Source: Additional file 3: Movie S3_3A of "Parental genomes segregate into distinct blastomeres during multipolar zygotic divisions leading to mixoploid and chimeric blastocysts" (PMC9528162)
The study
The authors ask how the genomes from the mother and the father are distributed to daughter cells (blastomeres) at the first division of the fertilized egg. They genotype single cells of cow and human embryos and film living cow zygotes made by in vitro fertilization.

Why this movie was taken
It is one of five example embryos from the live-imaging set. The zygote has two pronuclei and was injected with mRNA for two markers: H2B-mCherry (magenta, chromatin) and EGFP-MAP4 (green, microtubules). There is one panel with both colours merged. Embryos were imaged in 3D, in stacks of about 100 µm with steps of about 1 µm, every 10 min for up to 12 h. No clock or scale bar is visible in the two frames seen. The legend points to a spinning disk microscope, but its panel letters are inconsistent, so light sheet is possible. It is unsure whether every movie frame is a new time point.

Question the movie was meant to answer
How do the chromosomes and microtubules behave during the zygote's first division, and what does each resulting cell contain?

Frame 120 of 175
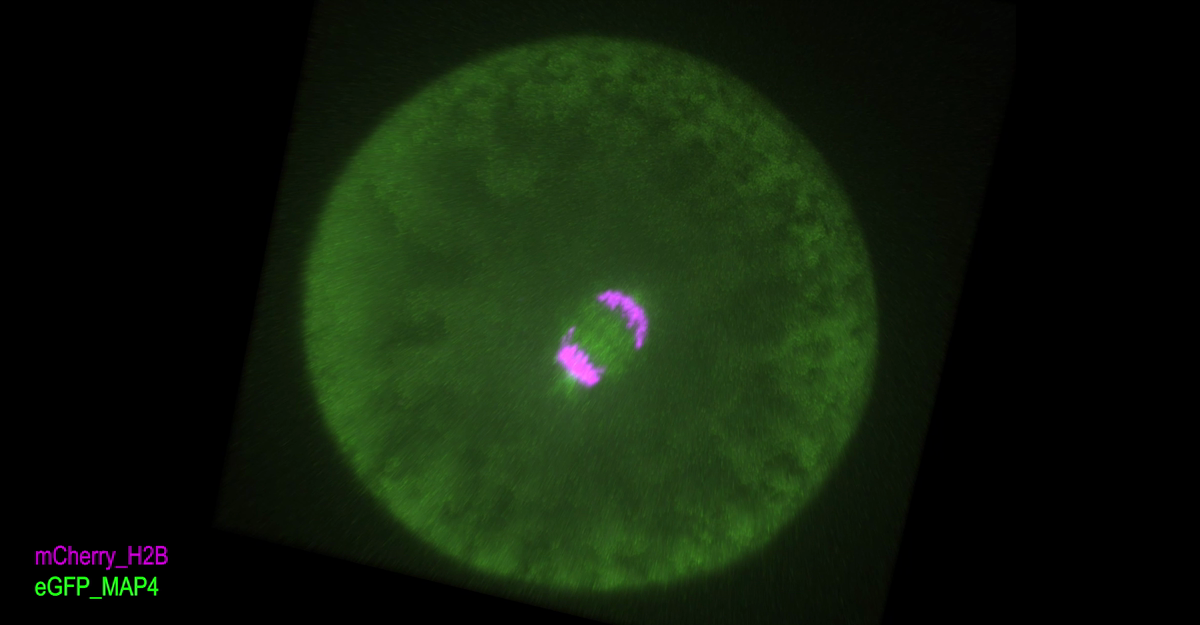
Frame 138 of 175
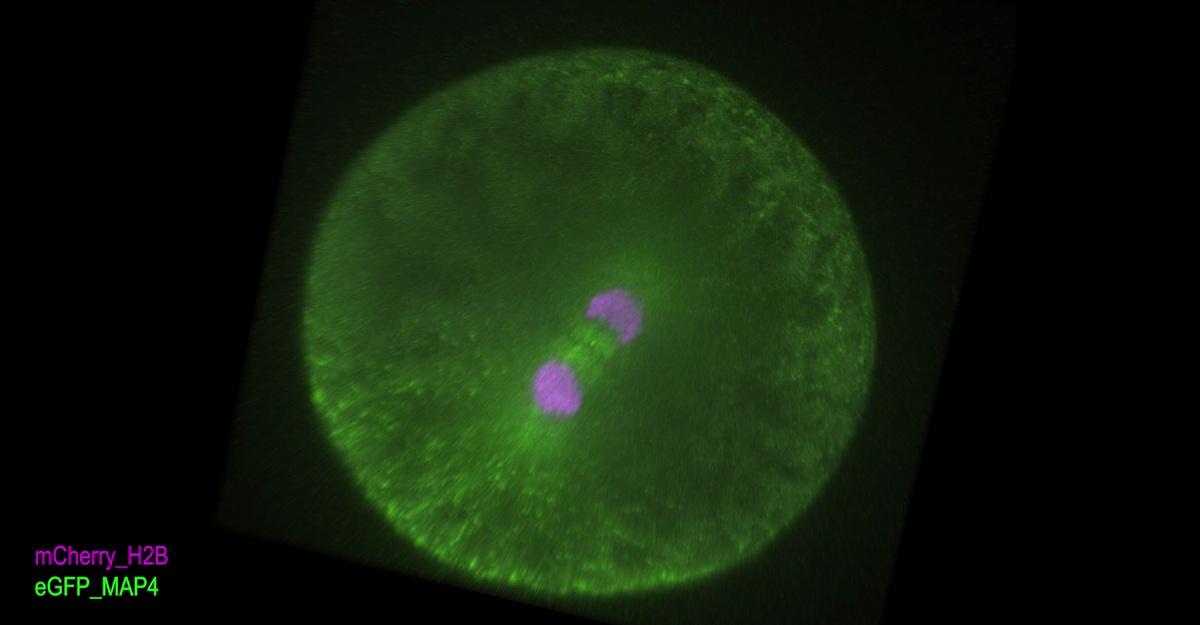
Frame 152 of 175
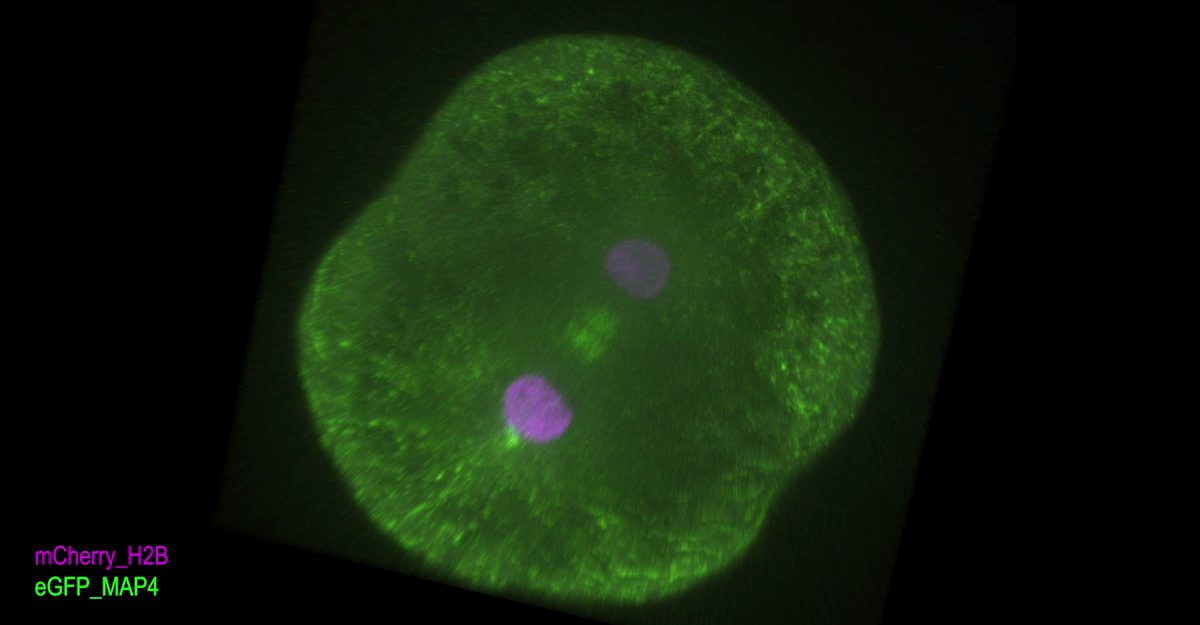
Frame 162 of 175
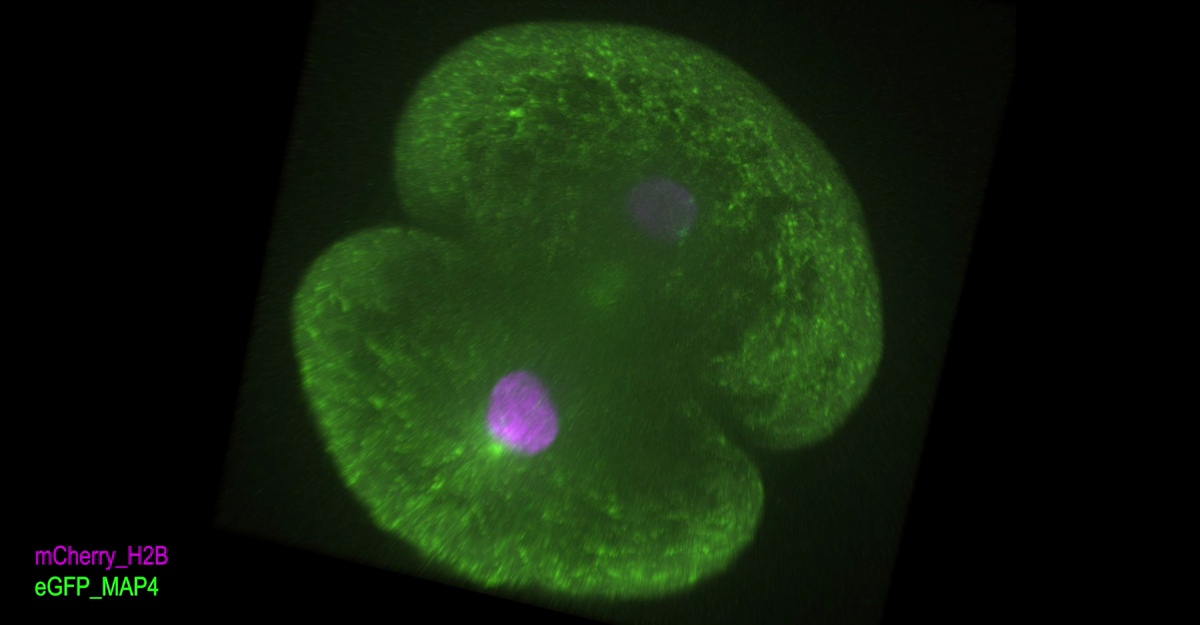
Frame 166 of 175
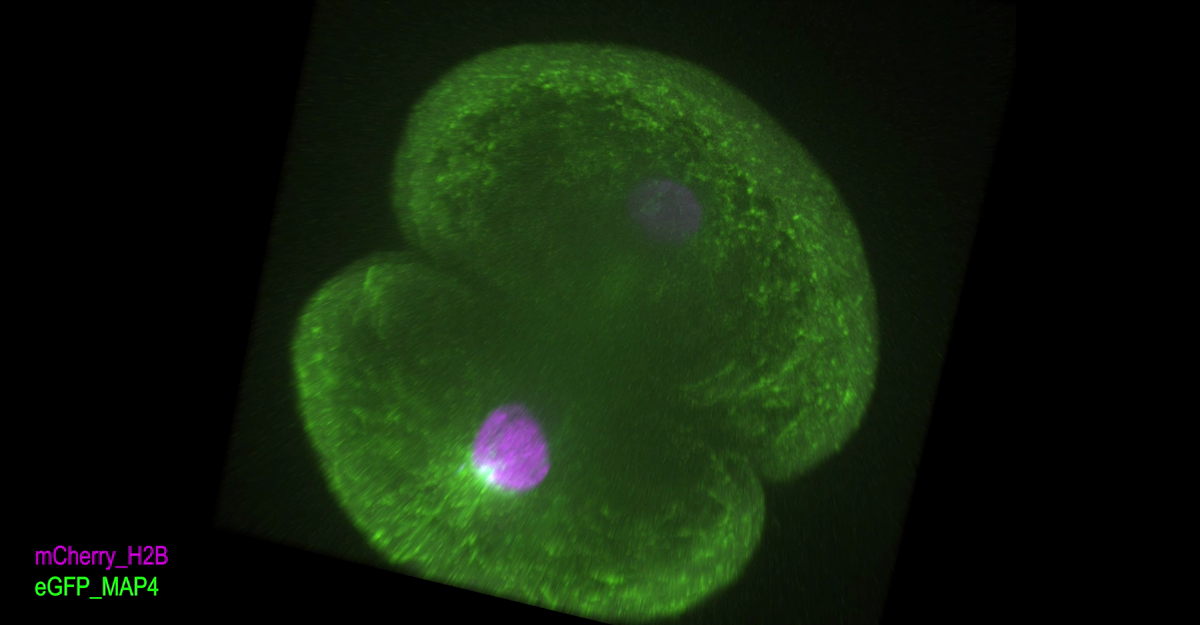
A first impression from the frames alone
Peripheral MAP4 speckles switch on sector by sector during mitotic exit. Seen: at 129 the periphery lacks distinct speckles. At 134 bright short streaks fill the sector facing the stronger aster, at 138 weaker ones appear along other rims, and by 144-149 they lie nearly all round the cell. The first streaks are conspicuous near the cortex, not only near the pole, and appear within about one imaging interval. Inference: this may be aster growth, but crossing that distance in one step would be fast if the interval is only a few minutes, as the summary suggests. So either the interval is nearer the stated 10 minutes, or peripheral microtubules assemble in place as falling Cdk1 activity spreads outward. A spatial wave of mitotic exit would be notable in a mammalian zygote.

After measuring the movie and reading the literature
Microtubule streaks fill a dividing cow zygote
In one fertilized cow egg finishing its first division, fine microtubule streaks appear at the rim first beside the brighter spindle pole, one image later beside the other pole and last along the future cleavage plane, an order that fits two growing microtubule asters but does not prove it.

When an animal egg leaves mitosis, microtubules regrow from the spindle poles as large asters that fill the cytoplasm (established knowledge). The first reader saw MAP4 streaks appear sector by sector at the rim of a cow zygote and wondered whether a wave of mitotic exit switches them on.

What cannot be tested comes first. There are no growing-end comets, Cdk1 reporter, raw stacks or time stamps, so cause and mechanism stay open. Of the tests that could be run, one supports aster spread, one does not discriminate and one goes against it.

The observation is real in this one bipolar zygote. The movie holds about 40 distinct images, and the event covers three consecutive steps. Rim texture rises first in 5 of 5 south-west sectors, one image later in 5 of 5 north-east sectors and last in 5 of 5 equatorial sectors. Onset follows distance to the nearer spindle pole (rho 0.86), better than one pole or the spindle middle, and near its best at the true axis. South-west streaks become radial.

Several measurements do not fit neatly. Over the whole cell the relation is no better than the best rotated control. One equatorial wedge fills from outside first, and texture in the north-east and south is not radial. The south-west was the brightest sector beforehand, so focus or illumination may add to the delay.

In the other movies, all multipolar, three of four look alike by eye. In S7 fibres lengthen from the larger spindle, in S5 a sector fills after an off-spindle aster appears, and in S4 the rim changes by sectors. Measured, S7 agrees weakly and S5 does not. I therefore claim the order for one zygote only.

The speed objection does not hold. The Methods state 10 min, but the labels of Fig. 3A and the image count imply about 5 min (inference). The south-west front then needs at least about 5 um/min, against about 20 um/min for frog asters. A polymerization wave at 32 um/min, known from frog extract, would also cross within one image, so the movie cannot exclude it.

Fig. 3A at +150 min shows the half-filled state without comment. The nearest known result is the frog extract wave. What remains new is the order of rim filling in one cow zygote. I judge spread from two asters about 70% likely: a descriptive detail of modest interest, with a probable timing slip in the Methods.

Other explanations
1. Aster spread with nucleation away from centrosomes: about 40%, a variant inside the best explanation. FOR: accepted model in frog extract; short discontinuous streaks; south-west bins rise within one step; outer-first rise in the north-west wedge. AGAINST: nothing here; untestable without plus-end comets.
2. A Cdk1-inactivation wave with assembly in place: about 12% as sole cause. FOR: frog extract shows polymerization waves at mitotic exit at 32 +/- 6 um/min; non-radial speckles and outer-first rise. AGAINST: a single source at the spindle middle fits the rim less well (0.47 against 0.86). A wave starting at both poles is not excluded. No Cdk1 reporter.
3. Unequal illumination, focus or spindle tilt: about 20% for the delay between the two sides, under 5% for the speckles. FOR: south-west was the brightest sector before onset; the north-east nucleus dims later. AGAINST: the north-east rim had the higher baseline texture and showed speckles one image later in the same view.
4. Display rescaling or compression: under 3%. Texture was normalized locally and sectors changed at different time points.

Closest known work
Nearest: PMC7755385 (opened): at mitotic exit in frog egg extract, microtubule polymerization spreads outward from asters at 32 +/- 6 um/min. Same: ordered filling from an aster at mitotic exit. Differs: extract, not a mammalian zygote.
PMC5207775 (opened): frog asters grow as a travelling front at 20-22 um/min with nucleation away from the centrosome.
PMC8563290 (opened in passages): bovine zygotes with the same markers every 2.5 min; the passages returned concern spindle assembly, and I saw none on rim filling after anaphase. Its videos were not checked.
PMC3014712 (opened in passages): fixed buffalo zygotes; the sperm aster extends through the ooplasm before mitosis.
Two searches gave no direct match by title and opening.
Left as new: only the order of rim filling at one mitotic exit in one bovine zygote.

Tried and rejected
First script failed for a missing module, redone as a check. Whole-cell tile onsets: main movie rho 0.52, not above the best rotated control (0.54); MOESM7 rho 0.36, p 0.045, n=32, only just above controls (0.31); MOESM5 rho -0.16, n=46, with the earliest tiles (frames 56 and 61) far from the hand-placed asters (median 231 and 166 px). Bright background granules and hand-placed centres limit that test, but the result is against the reading. A moving front in the north-east wedge was not found, and the north-west wedge rose outside first. Orientation could not say where south-west streaks point: pole 0.64, cell centre 0.66, other pole 0.68. MOESM6 not used for timing, as its brightness scale changes when the rim becomes visible.

